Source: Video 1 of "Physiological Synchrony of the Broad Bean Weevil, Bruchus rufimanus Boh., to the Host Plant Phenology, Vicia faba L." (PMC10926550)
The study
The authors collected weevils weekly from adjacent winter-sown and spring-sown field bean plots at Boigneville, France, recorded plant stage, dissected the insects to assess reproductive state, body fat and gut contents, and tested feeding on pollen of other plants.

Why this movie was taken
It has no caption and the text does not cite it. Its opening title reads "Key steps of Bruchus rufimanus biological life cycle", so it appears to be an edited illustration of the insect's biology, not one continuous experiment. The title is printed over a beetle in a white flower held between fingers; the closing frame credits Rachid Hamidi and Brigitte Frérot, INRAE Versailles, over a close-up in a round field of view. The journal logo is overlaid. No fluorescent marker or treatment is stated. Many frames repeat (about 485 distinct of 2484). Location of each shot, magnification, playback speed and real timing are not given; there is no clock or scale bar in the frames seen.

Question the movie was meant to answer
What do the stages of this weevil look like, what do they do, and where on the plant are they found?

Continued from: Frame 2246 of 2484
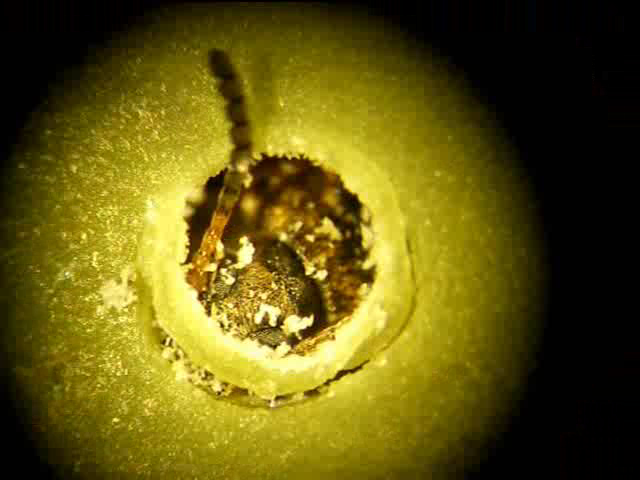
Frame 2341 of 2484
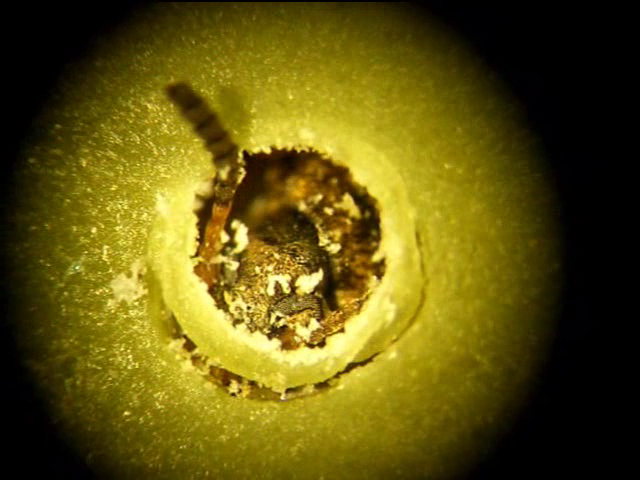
The new adult is probably gnawing at the rim in short bouts. Its head rocks back and forth within the hole, repeatedly exposing more and then less of the dark, pitted crown behind the crumb-dusted face, and late on it draws back from the near rim. The opening has not clearly widened against the pale ring, and the mandibles stay hidden, so any bites must be shaving off very little. It could instead be turning to reposition, which in related beetles allows cutting around the edge.

As the head withdraws, a finely ridged dark patch emerges near the rim, matching another beside the base of the raised antenna. These look like the two compound eyes, so the mouth would face the rim between them. The antenna swings outward twice, reaching furthest as the head pulls back, probably continuing to sample outside.

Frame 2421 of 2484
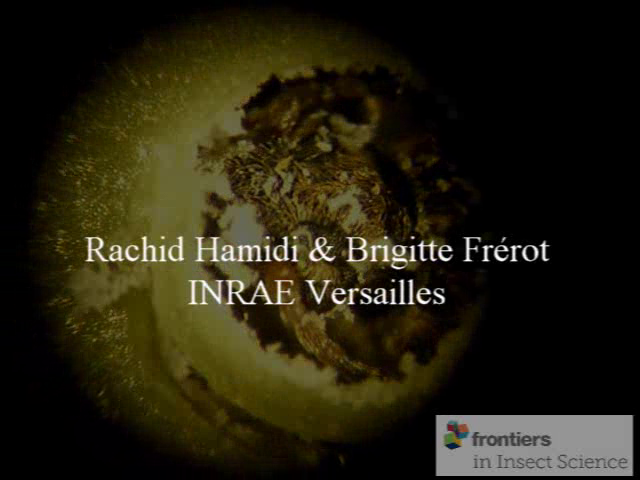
The new adult is still inside the seed, rolling its head at the rim in what is probably continued gnawing. The movie cuts closer, so the larger hole is not growth. The head tips enough to bring the far eye and the reddish base of the second antenna into clearer view, then partly hides them again, while the opening's notched outline stays much the same. No bite is resolved.

The facets confirm that the ridged patches are compound eyes. The near eye curves around a hair-filled notch beside the antenna's base, the horseshoe-shaped eye typical of seed beetles. The notch opens toward the rim where pale crumbs are heaped, so the hidden mandibles probably face that edge, and the crumbs are probably seed tissue they have cut loose. The textured dome is therefore the haired head between the eyes.

The shot fades to credits before the beetle leaves, so emergence itself, and its later overwintering, go unseen.

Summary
*Bruchus rufimanus* ties its reproduction to flowers, pods and seeds in turn. From other work, pollen helps adults leave reproductive diapause, and larvae develop inside bean seeds (PMC9961048). The movie joins separate shots, probably of different individuals, and has no clock, so I give frame numbers. An adult sits in a hand-held bean flower (1–76, a still). An adult then holds wild *Prunus* anthers, swinging its head towards and away from them, probably feeding (86–461). A dissection shows a hooked spermatheca beside a dense sperm mass (about 461–876); threads at the rim rearrange throughout, and bend and curl individually in the closest view (786–871), so the sperm are probably alive. On a green pod, a female keeps her footholds while she draws her abdomen tip forward off a yellow egg whose outer end stays put (about 1080–1770), despite visits by other weevils. After a pause she walks away (about 1921–1985), leaving the egg attached. Finally, a new adult behind a ragged seed hole rocks its head and moves one antenna in and out, probably gnawing (about 2021–2421). The hole never clearly widens, and the beetle does not leave.

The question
The movie answers partly. It clearly places an adult in a bean flower (1), an adult at *Prunus* stamens (86–461), a female laying on the pod wall (about 881–1985) and a new adult inside a seed (about 2021–2421). Egg-laying is the best-documented act, because the egg stays when she leaves. Feeding and hole-cutting fit the captions and postures, and crumbs gather outside the exit hole, but no pollen is seen swallowed and no bite is resolved. The spermatheca and sperm imply mating only if the sperm came from that female. Mating, larva, pupa, completed emergence and overwintering are not shown, and the cuts give no timing or link to plant stage.

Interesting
A second weevil examined the female at about 916–1081, and one reached an antenna towards her emerging egg, leaned over her abdomen and crossed her tip at about 1601–1681; she stayed both times. She held her abdomen tip on the pod during the first visit and began drawing off the egg at about the time it ended, which may be coincidence. The visitor could be a male seeking a mate or a female assessing a laying site. The encounters are clear, their purpose is not. Sexed, marked beetles and pods with washed or unwashed eggs would test this.

Sperm threads at the rim rearranged while the mass held its outline: their pattern lost about half its correlation over 120 frames (486–781) and turned over faster in the closest view (786–871), while neighbouring tissue kept its pattern. Tangled tails may beat without dispersing, which could reflect storage as an active bundle. I am moderately sure of motility. High-speed imaging, viability stains and immobilised controls would test it.

The enclosed adult repeatedly extended one antenna through the hole (about 2126–2341), once as its head drew back. The movement is certain; sampling outside conditions before leaving is a guess, and the antenna may simply be moved clear. Changing outside odour, humidity or temperature, with antennae intact or coated, and timing emergence would test it.

